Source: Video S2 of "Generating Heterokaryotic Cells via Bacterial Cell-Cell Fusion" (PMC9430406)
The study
The authors use wall-deficient L-forms of the actinobacterium Kitasatospora viridifaciens. They mix two marked strains, one with EGFP and apramycin resistance and one with mCherry and hygromycin resistance, induce fusion, and select on both antibiotics.

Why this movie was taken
To follow individual cells from double-selected cultures over time. Cells were precultured for 3 days with both antibiotics, then put in fresh liquid medium with both antibiotics in a 96-well plate at 30°C and imaged on an automated microscope (63x dry objective). Four panels, left to right: bright-field; EGFP (green, cytoplasmic marker of one parent); mCherry (red, marker of the other parent); overlay of green and red (both together look yellow to orange). Stated imaging is every 10 min for 16 h, but the file has 120 frames, so the time per frame is uncertain. No clock is printed; the scale bar length is not stated.

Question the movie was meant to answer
What happens over time to the shape, number and fluorescence of cells carrying both markers?

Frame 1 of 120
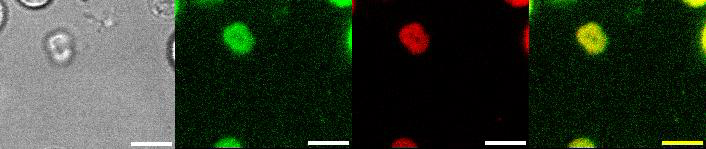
This is a cell of *Kitasatospora viridifaciens* living without its peptidoglycan wall, so only a soft membrane bounds its cytoplasm. In L-forms generally, proliferation doesn't need the FtsZ division machinery: membrane made in excess of volume deforms the cell into bulges, tubes or internal vesicles, which may pinch off as progeny. A bare membrane can also merge with another, pooling the cytoplasm and chromosomes of two parents. Here one parent supplied EGFP and apramycin resistance, the other mCherry and hygromycin resistance, and with both drugs present a cell should need both resistance genes to keep growing. The movie asks whether such cells grow, divide and pass on both markers.

At the start, the central cell holds EGFP and mCherry throughout the same outline, so both proteins share one cytoplasm, as expected of a fusion product or its descendant. Three days of double selection make continued expression from both parental genomes more likely than leftover protein, though one frame can't show whether those genomes stay separate or have recombined. The cell is slightly oblong, with an uneven, lobed interior in bright-field, perhaps from internal vesicles or early deformation. The neighbours cut off by the field edge also carry both markers, so this cell isn't a lone exception. No fusion or division is visible yet.

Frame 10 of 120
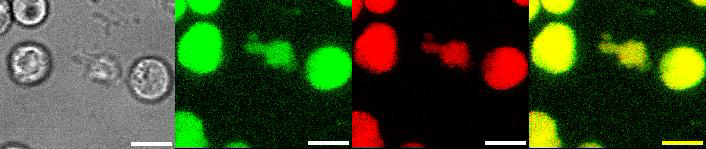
The central cell's membrane is being reshaped into the irregular proliferative form typical of L-forms. The cell shifts between exposures at first, then settles by about frame 7. Its compact body draws out into a tapered shape by frame 5, and by frames 8-10 it carries a narrow, knobbly extension. This supports the earlier suggestion of early deformation. Its outline grows by about 40%, while its total mCherry and EGFP rise much less, so surface is being added or flattened faster than cytoplasm is made. Surplus membrane without a wall or division ring would do this, although osmotic stress or damage could also distort it. The small knobs may be future progeny, but none has clearly separated.

EGFP and mCherry both extend into the lobes, so progeny pinched off here would inherit both proteins; whether they would receive both genomes is unknown.

Round cells come and go because they drift in the liquid, so their changing number shows neither division nor fusion. Most carry both markers. One small passing cell shows only EGFP at frame 5, but a similar one, smeared by movement at frame 6, also carries weak mCherry, so movement between exposures explains this better than marker loss. A large lobed cell passes close at frame 4 without adding marker to the central cell.

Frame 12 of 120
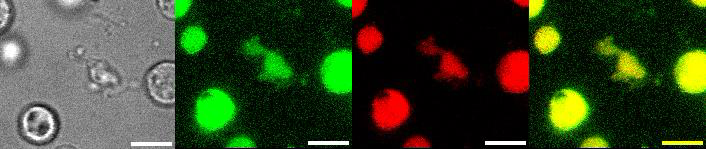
The central L-form keeps remodelling its membrane without dividing. Its knobbly extension forks at frame 11, then at frame 12 forms a broader lobe with a small round tip, while the main body goes from rounded to angular with several corners. On the opposite side a second outgrowth appears at frame 12, a very thin process carrying a small, dim bead with both markers. Such quick changes fit a floppy membrane with surplus area, with no wall to fix a shape. EGFP and mCherry still run together through the narrow neck, so the lobe probably shares the parent's cytoplasm and hasn't been released. Total mCherry is nearly unchanged, so growth can't be claimed and stress or damage remains possible.

A round double-marked neighbour that has drifted in shows another use of membrane. Its bright-field interior has dark compartments, and both markers are missing from one patch near its edge. An internal vesicle would exclude cytoplasmic proteins this way. In other work on this species, such vesicles form when the membrane folds inward and traps outside medium [PMC9500057], but that step isn't seen here.

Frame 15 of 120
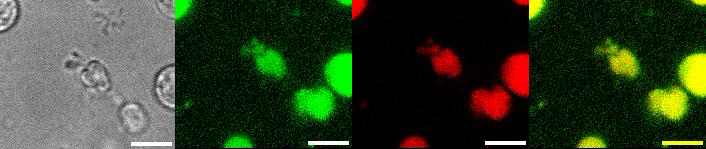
The central L-form's main body relaxes from the cornered shape of frame 12 to a compact oval by frames 14-15, while the surplus membrane stays mostly in its knobbly extension. So the angular shape was transient, as expected of a soft membrane. In the extension, bright-field now resolves small rounded bodies on a narrow stalk. Both markers are dimmer there, probably because these parts are thin and hold little cytoplasm. They may be budding progeny, but they stay beside the parent and none is clearly released. The thin process on the opposite side is still visible at frames 13 and 15 as a fine bright-field thread. The cell keeps its place while others drift, so it is probably stuck to the well bottom.

Large double-marked cells pass close at frames 13 and 15, near the tip of that thread, yet the first is gone by frame 14 and the central cell hasn't gained volume or total marker: proximity alone brought no detectable fusion. The visitor at frame 15 looks two-lobed by fluorescence but a single oval in bright-field, so movement or rotation between exposures could explain it, and it isn't evidence of division.

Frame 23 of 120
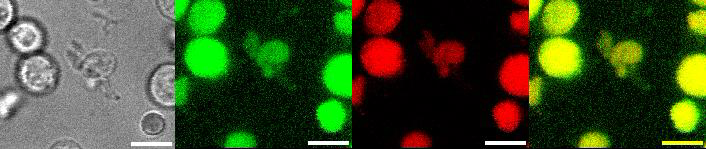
The central L-form now spreads its surplus membrane in several directions. The body stretches at frame 16, and the thin process opposite the old extension, first seen at frame 12, shows a clear beaded tip. By frames 18-20 a second broad lobe has formed beneath the body, and by frame 23 the body is rounder, with elongated lobes on one side and a fine, beaded tail on the other. New outgrowths with no sharp increase in body size fit membrane surplus better than simple swelling. EGFP and mCherry fill the main lobes, but the tail is barely fluorescent, so it holds little cytoplasm. No progeny is clearly released.

Both markers dim and the body's bright-field contrast fades, but the cell isn't losing them. Summed over its whole outline, each marker holds roughly steady while the outline widens by about a quarter. The cell is therefore thinning as it spreads, and a leaking or bleached cell would have lost total signal unless synthesis replaced it.

Among the drifters, the touching pair at frames 22-23 keeps two outlines, so contact hasn't produced visible fusion. The string of bright patches at frame 19 is probably one small cell moving during exposure, since bright-field shows a single small body nearby.

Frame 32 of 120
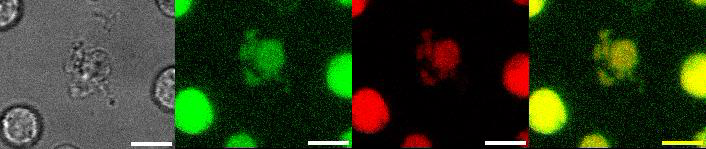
The central L-form is turning more of its surface into small lobes, so the single cell now looks like a cluster. Through frame 27 it has a body with a few outgrowths. By frames 29-32, bright-field shows many small granular bodies crowded along one side, while the main body stays about the same size. Excess membrane subdividing into bead-like lobes would explain this. The outline has widened by about a quarter since frame 23, and total mCherry and EGFP have both edged up by about a tenth. That points to modest growth during subdivision and away from slow disintegration, which should shed protein.

EGFP and mCherry label the same lobes, and by frame 32 dark gaps set some apart from the body. Those lobes may be progeny pinching off, but thin, dim necks could still join them and none moves away. The fine beaded tail persists on the other side, nearly without fluorescence.

A large double-marked cell touches or overlaps the outgrowths at frame 26 but is separate again at frame 27, with no brightening of the central cell: again, no detectable fusion.

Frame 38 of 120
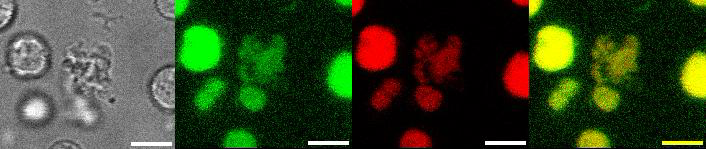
The central L-form's main body, round at frame 32, is now being drawn into the lobes itself. It turns angular by frames 33-34, and by frames 36-38 a deep notch divides it into a branched, finger-like mass. Excess membrane probably now deforms the whole cell, not just its margin. EGFP and mCherry remain together through the branches at lower brightness, but total mCherry through frame 37 is about a tenth higher than at frame 32, so the cell is still building cytoplasm and isn't collapsing. Lobes that looked detached at frame 32 appear joined again by frame 35, suggesting they were still connected. No release is certain.

The large double-marked neighbour at the field edge stays round in the same medium, so osmotic conditions alone don't readily explain the central cell's deformation.

The two dim, double-marked bodies beside the cluster at frame 38 are absent one frame earlier and blurred in bright-field, so they are more likely drifting cells than progeny. The small visitor at frame 35 shows EGFP without clear mCherry, but movement between exposures could explain this.

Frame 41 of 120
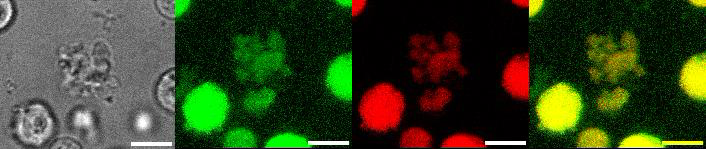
The central L-form keeps dividing its surface into lobes. By frame 41 its branched mass has become a cluster of rounder lobes with deeper clefts, and bright-field outlines one smooth oval lobe at its edge. Surplus membrane rounding up into progeny-sized compartments would explain this. EGFP and mCherry remain low in the same lobes, with no further abrupt loss, so wholesale lysis still looks unlikely. The lobes stay together and none is clearly released.

A dim double-marked body lies close beside the cluster in every frame, and at frame 39 it appears lobed, with small granules between it and the cluster. This makes a loose attachment a little more plausible than I allowed at frame 38, but no fluorescent bridge is visible and it could still be passing cells.

A large double-marked cell touches or overlaps the cluster at frame 40, then lies apart at frame 41 with no brightening of the cluster, so no fusion is detected. The small double-marked knobs on a large cell at frames 39-40 may be buds or adhering vesicles.

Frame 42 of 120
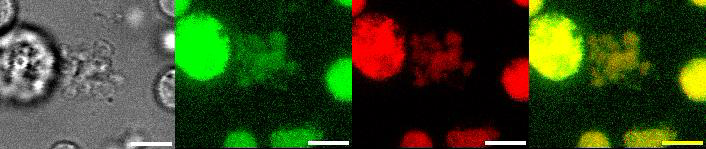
The central L-form keeps its low EGFP and mCherry in the same branched lobes and releases no certain progeny. The lobes shift slightly and the smooth oval one is less distinct in bright-field, which fits a soft membrane still changing shape.

The dim double-marked body that stayed beside the cluster is gone from that spot in a single interval, while the cluster holds its place. That weakens the loose attachment I allowed at frame 41: it was more likely a drifting cell, or at most weakly held.

A much larger double-marked cell now lies against the cluster. Its membrane outline stays round, and the nearest lobes remain dim, so no cytoplasm has visibly passed between them. Membrane contact alone again brings no detectable fusion. This cell's bright-field interior is crowded with dark spots, perhaps internal vesicles or dense granules, but EGFP is too saturated to show whether they exclude cytoplasm. It may be a new arrival, so its size isn't evidence of growth.

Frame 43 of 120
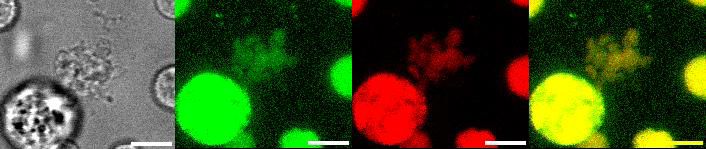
The central L-form stays a cluster of connected-looking lobes and gains no visible cytoplasm from its large visitor. That contact has ended within one interval: a large double-marked cell now lies further along the cluster's margin, a narrow dark gap separates it from the nearest lobe, and EGFP and mCherry in the lobes remain low. If this is the same cell, it has moved away without fusing. If it is another drifter, the earlier encounter still left no transferred marker. Its larger apparent size is therefore not evidence of growth.

The large cell's dark bright-field spots are sharper now, and mCherry shows several faint dim patches inside it. Internal vesicles excluding cytoplasm would explain both, slightly strengthening the idea from frame 42, but the patches are shallow and the cell may have moved between exposures, so dense granules remain possible.

The cluster's bright-field outline is a little more compact and granular, probably from continued shifting of soft membrane. No progeny is clearly released.

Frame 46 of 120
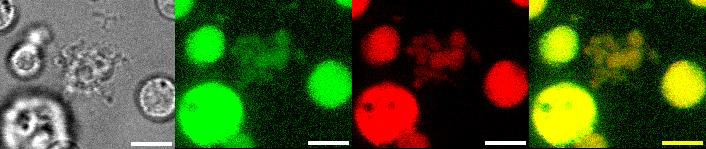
The central L-form keeps subdividing its soft membrane. By frame 46, mCherry shows more dark clefts between the lobes, and EGFP remains low in the same cluster. A pointed lobe joined to the cluster through frame 44 gives way at frames 45-46 to a small, dim body just beyond the margin, where bright-field shows a short process. This could be a bud pinching off, but a thin neck may still join it, so release remains unproven.

The large double-marked cell stays nearby without passing visible marker to the cluster. On its other side it abuts a dimmer double-marked cell that has sat at the field edge since the first frame. That resident keeps its lower brightness throughout, so these two have not visibly merged their cytoplasm.

In the large cell, two discrete patches now lack mCherry, and the clearer one is also dim in EGFP and lies near bright-field compartments. This strengthens the case for internal vesicles over dense granules alone, though changing focus or rotation may have revealed existing vesicles, so their formation isn't shown.

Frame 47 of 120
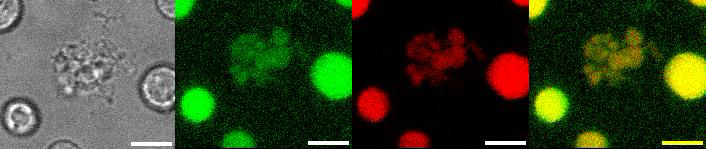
The central L-form's lobes are rounding into grape-like compartments. A lobe on its upper margin now bulges as a distinct small sphere, and dark clefts mark off its neighbours in mCherry, with EGFP in the same lobes. Surplus soft membrane pinching into near-spherical units would look like this, but their dim signals stay packed together, so narrow necks may still join them. The small body beyond the margin, a possible bud at frame 46, now appears in mCherry as part of a faint, thin trail leading back toward the cluster. This favours a tethered process over a released cell.

The large cell with internal patches is gone within one interval, leaving no visible debris or added fluorescence in the cluster, so it more likely drifted away than burst or fused. Its vesicles can no longer be followed. The resident double-marked cell it had touched at the field edge is still in place at its usual brightness, so that contact ended without merging.

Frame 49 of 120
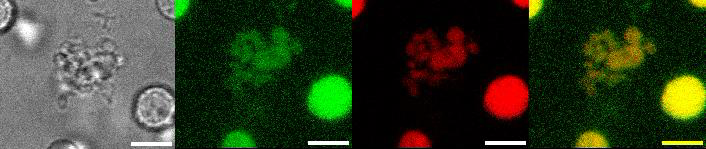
The central L-form is still reshaping a connected membrane rather than shedding progeny. The faint process that trailed from its margin at frame 47 becomes a small body close by at frame 48, and by frame 49 a rounded lobe carrying both markers, abutting the cluster. Retraction of a thin tether, with its cytoplasm gathering into a bead, would explain this and further weakens the idea that a bud had been released at frame 46. On the opposite lower side, a beaded process lengthens, with a small round tip in bright-field, so surplus membrane is probably pushed out in one place while drawn in at another.

One lobe now forms a ring around a centre low in EGFP and mCherry. An internal vesicle could exclude both proteins, but medium encircled by curved lobes would look the same.

A bright double-marked cell comes close at frame 48 and is gone at frame 49. The cluster stays dim, so again no fusion is detected.

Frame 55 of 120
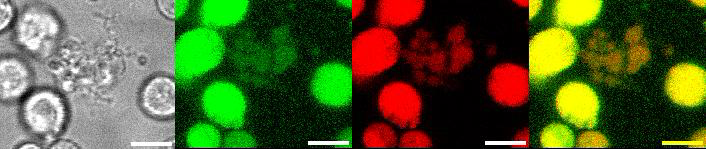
The central L-form is drawing its membrane into beads at its edges, giving the best candidates for progeny so far. On its lower side, a rounded lobe carrying both markers at frame 51 stands apart as a small bead by frames 52-54. A large drifting cell covers that spot at frame 55, so release, retraction or uptake can't be told apart. Another dim bead sits beyond the opposite margin through frame 55. It keeps nearly the same distance, suggesting an unseen thin tether or attachment to the well bottom.

The main mass opens into two groups of lobes with a wider cleft, and the ring of frame 49 does not persist, favouring medium between shifting lobes over an internal vesicle.

The cluster's EGFP is now clearly weaker relative to mCherry, yet its total EGFP hasn't fallen while total mCherry has risen. EGFP is therefore being diluted into new cytoplasm faster than it is replaced. The round resident cell at the field edge also loses EGFP relative to mCherry while looking intact, so repeated illumination bleaching EGFP is the simplest shared cause; a leaky or acidified cluster isn't needed, and marker-gene loss isn't shown.

Several large double-marked cells crowd the cluster without brightening its lobes, so no fusion is detected.

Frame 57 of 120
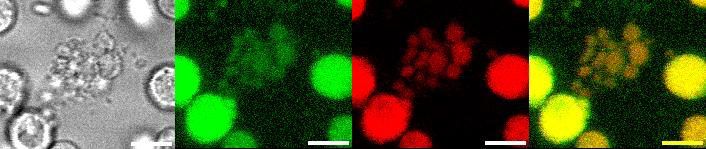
The central L-form's surplus membrane is still rounding into bead-like compartments. By frame 57, mCherry resolves the inner lobes as many small, near-spherical units, and bright-field outlines smooth rounded lobes on one side. They stay packed together, so thin necks may persist. EGFP remains weak in these lobes but falls no further, which argues against a rapid ongoing leak.

At frame 57 a row of small mCherry-positive beads, with barely detectable EGFP, runs from the lower margin toward a large double-marked cell, and bright granules follow the same path. This may be a beaded outgrowth or released progeny. The large cell also has knobs on the facing side, so some beads could be its own. Because the beads stay dim beside a bright cell, contact has brought no detectable fusion. The bead lost from view at frame 55 could be among them, but can't be identified.

The other distant bead keeps its place, still consistent with a tether or surface attachment.

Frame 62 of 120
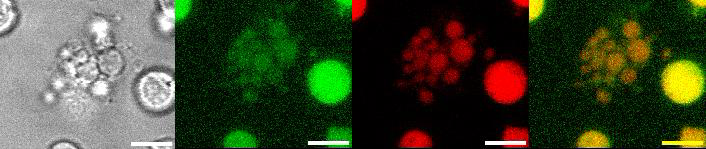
The central L-form's lobes are rounding up into larger, smoother spheres. The outer lobe, elongated at frame 58, is nearly circular by frame 60 and stays so, and by frame 62 both bright-field and mCherry outline fewer, cleaner compartments. Membrane pinching at narrow necks would do this, but cytoplasm draining between connected lobes, or lobes re-merging, could also make larger units. EGFP remains weak and mCherry steady, so wholesale leakage still looks unlikely.

The bead row at the lower margin seems to gather into one round body by frame 60, as a beaded thread might when it breaks up or retracts. A large cell covers this area at frame 61. At frame 62 it is gone and a dim double-marked bead stands just off the cluster in a different position, so its identity, and its release, remain unproven. The cluster gained no brightness, so again no fusion is detected.

The top lobe has extended a fine bright-field thread toward a branched structure above it, and mCherry shows a faint tip on that lobe at frames 59-60. The branched structure isn't an outgrowth of this cell: it lay at the same spot in the first frame, before the cell settled, with faint EGFP and no detectable mCherry, so it is probably a remnant on the well bottom. The bead beyond the opposite margin keeps its place.

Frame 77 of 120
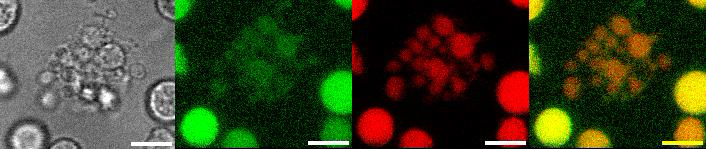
The central L-form is spreading and subdividing again. By frame 77 its lobes cover a wider area, with additional small mCherry-positive spheres along the lower and outer margins, so the fewer, cleaner compartments I described at frame 62 did not last. The larger lobes stay round while one extends a pointed process. Surplus membrane still being made and pinched would explain this. mCherry per area holds steady while the footprint widens by about a fifth, so total mCherry also rises by about a fifth. Loosening of stacked lobes would spread the signal without adding to it, so this is better read as growth with continued protein synthesis. Total EGFP stays level, and EGFP per area keeps falling.

A double-marked body lies off the lower margin from frame 67 onward and shifts back and forth at a limited distance. It looks swollen only at frame 69, where bright-field shows it out of focus, so blur or movement explains that. A tethered progeny cell would behave this way, though successive drifters aren't excluded. The bead beyond the opposite margin stays put and is a little brighter in mCherry than in the low fifties, so it may be growing or filling through a thin neck.

The remnant above the cluster is still visible, and the upper lobes have spread close beneath it. Large neighbours still show no fusion with the cluster.

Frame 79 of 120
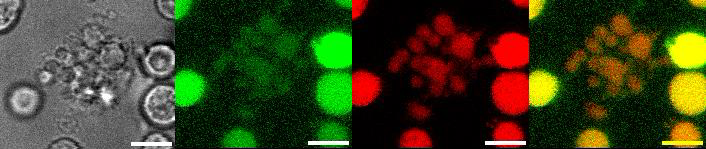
The central L-form keeps its candidate progeny cell nearby but apart. The double-marked body off its lower margin moves outward in two successive steps, and by frame 79 a clear stretch of medium separates it from the cluster. It had already lain about this far out at frame 75 and come back by frame 77, so the move looks like wandering within a limited range. A fine tether or a loose hold on the well bottom would explain that, since passing cells usually vanish within one interval. It also changes from a smooth oval to an irregular, faintly granular form, perhaps through reshaping, loss of focus or damage, so its viability is unknown.

Nearby, two marginal beads distinct at frame 78 look like one elongated lobe at frame 79. They may have rejoined or simply come together.

Beyond the opposite margin, the long-stationary bead becomes a faint mCherry smear as a bright cell arrives beside it. It may have been displaced, hidden or absorbed, but a dim bead would add too little marker to show fusion. Within the cluster, EGFP remains weak and mCherry roughly steady.

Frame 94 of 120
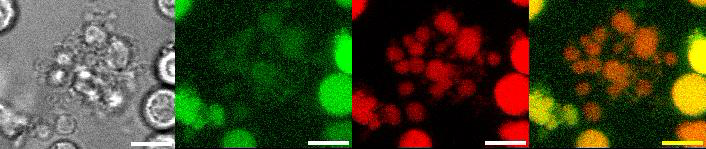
The central L-form's lobes are resolving into discrete spheres. By frame 94, mCherry shows more than a dozen rounded units with dark gaps between many of them, where frame 79 still had a merged core. Necks narrowing or breaking as surplus membrane rounds up would explain this. The group still holds together, so thin tethers probably remain. Total mCherry is now about five times that of the single cell at frame 1, while EGFP has not kept pace.

The body off the lower margin rounds into a smooth sphere by frame 87 but wanders only slightly, at times nearer the cluster, so a tether or surface attachment fits. Its low EGFP relative to mCherry matches the cluster's, supporting descent from it. It holds more mCherry than it did in the seventies, so it is probably growing or being filled.

The bead on the opposite side is distinct again from frame 81, so the bright cell did not absorb it, and it too has gained mCherry.

From about frame 88, a lobed L-form richer in EGFP drifts in. By frame 94 it lies beside the rounded body, with a small EGFP-rich bead between them, but their different marker ratios show no detectable mixing. Its shape suggests the central cell's lobed form isn't unique.

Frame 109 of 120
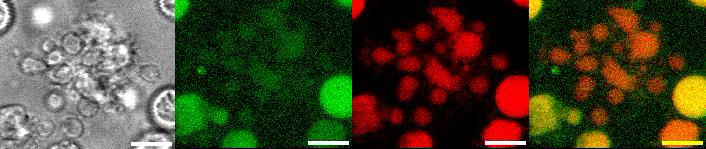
The central L-form's spheres are spreading apart, yet still behave as one group. By frame 109 the outer mCherry-positive units sit further out with wider gaps, and bright-field outlines several smooth, vesicle-like spheres along one side. Necks thinning or breaking would explain this, as would loosening of stacked lobes. The top lobe turns angular from frame 104 and a core lobe elongates, so rounding isn't one-way. The body off the lower margin barely moves, again favouring a tether or attachment.

The EGFP-rich neighbour remodels faster. By frame 99 it extends a lobed arm that appears to touch one of the cluster's outer spheres, pulls back by frame 101, and is more compact by frames 107-109. That sphere keeps its mCherry-dominated ratio, so even this close contact between two irregular L-forms brought no detectable cytoplasmic mixing.

The EGFP-only speck at frame 109 appears in a single frame; movement between exposures could explain it, so marker loss isn't shown.

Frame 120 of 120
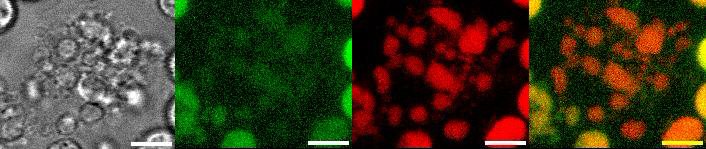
The central L-form ends the movie as a loose colony of mCherry-dominated compartments, still rearranging their membranes. One outer sphere lines up with a core lobe as a near-continuous strand at frames 113-118, then stands apart as an oval by frame 120. Lobes may be rejoining and re-pinching, or just touching. More small mCherry specks surround the larger lobes, and total mCherry keeps rising, which fits growth with subdivision better than fragmentation. EGFP stays barely above background. A bright double-marked cell touches or overlaps the upper margin at frame 118 without visible transfer.

The best candidate for a freed progeny cell appears now. From frame 114 a sphere below the cluster changes position between frames, clear of the other lobes at frames 114 and 120. It is mCherry-dominated with almost no EGFP, like the colony and unlike the EGFP-bright drifters. It may have pinched off the colony, though a similarly EGFP-poor resident cell at the field edge could also be its source.

The EGFP-rich neighbour, now losing EGFP relative to mCherry, has a region lacking both markers at frame 113, still seen at frame 120: an internal vesicle, or medium enclosed by a curling arm. A knob on it at frames 115-116 precedes a separate double-marked sphere at frame 118, absent by frame 120. Budding is plausible, but a drifter could look the same.

Overall, one double-marked cell became many compartments without detectable fusion; their independence, viability and genome content remain unproven.

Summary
This wall-less *Kitasatospora* L-form grows while it reshapes and subdivides a soft membrane. In other L-forms, surplus membrane drives such proliferation without the usual division machinery [PMC4244569]. At frame 1, one compact cell holds EGFP and mCherry in the same outline, as expected of a fusion product or its descendant. It extends a knobbly process by frames 8-10, carries many small lobes by frame 32, and becomes a branched cluster by frames 38-46. By frame 62 the lobes are distinct spheres. By frame 94 more than a dozen rounded units are visible, and by frame 120 they form a loose, much wider colony.

The early dimming is mainly thinning: total mCherry is not lost as the cell spreads. It then rises about fivefold by frame 94 and roughly eightfold by frame 120, so this is growth with synthesis, not disintegration. Total EGFP about doubles by frame 60, then stays level, so each compartment becomes EGFP-poor. Repeated contacts with neighbours bring no detectable fusion. At 10 minutes per frame the movie would span about 20 hours, but the stated run is 16, so frame numbers are safer.

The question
The movie answers this partly. Shape is clearest: one compact cell becomes lobed, then a cluster of spheres (frames 1, 32, 46, 62, 120). Number rises from one outline to many mCherry-positive compartments (frames 62-120), but thin necks may join them. The body off the lower margin only wanders nearby (frames 75-110). An EGFP-poor sphere that moves freely at frames 114-120 is the best candidate for released progeny, but its origin isn't certain. Drifting cells can't be counted.

Fluorescence starts with both markers, then becomes mCherry-dominated, with EGFP per area barely above background at frame 120. Whether both genomes persist or have recombined can't be read from the proteins. One central cell is followed here, but in another four-panel movie from the same paper several double-marked cells also become lobed clusters that turn mCherry-dominated, so its path isn't unique.

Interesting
1. EGFP fades in all compartments alike while mCherry accumulates. Random sorting of two genomes should give a mosaic, so a shared cause is likelier. Round cells that stay in view shift the same way without subdividing: the resident at the field edge halves its EGFP-to-mCherry ratio, and stationary cells in the other movie also shift. Drifters, which received less light, arrive with bright EGFP, and the lobed visitor loses it after staying. This favours bleaching, with dilution by growth making the fall larger in the cluster; lower EGFP expression or acidification isn't excluded. Confidence in the shift is high, in its cause moderate. Test with unexposed controls, swapped fluorophores, a pH sensor, and sequencing or resistance tests of single progeny.

2. The central cell proliferates irregularly while some double-marked neighbours stay round for the whole movie, here and in the other movie, and some drifters probably hold internal vesicles (frame 46). They may differ in membrane synthesis or physiological state. Confidence in the difference is high, in its cause low. Test by tracking immobilised cells with a membrane dye and inhibiting fatty-acid synthesis.

3. Close contacts leave marker levels unchanged, so touching alone may rarely cause fusion here. In a further movie from the paper, two adjoining double-marked cells keep separate outlines for about 20 frames until one loses both markers within a single interval, which shows how abrupt lysis looks and that nothing like it happens in the central cell. Confidence is moderate: contacts were mostly brief, and small transfers between double-marked cells are hard to see. Test by holding singly marked cells together, with and without a fusion inducer.

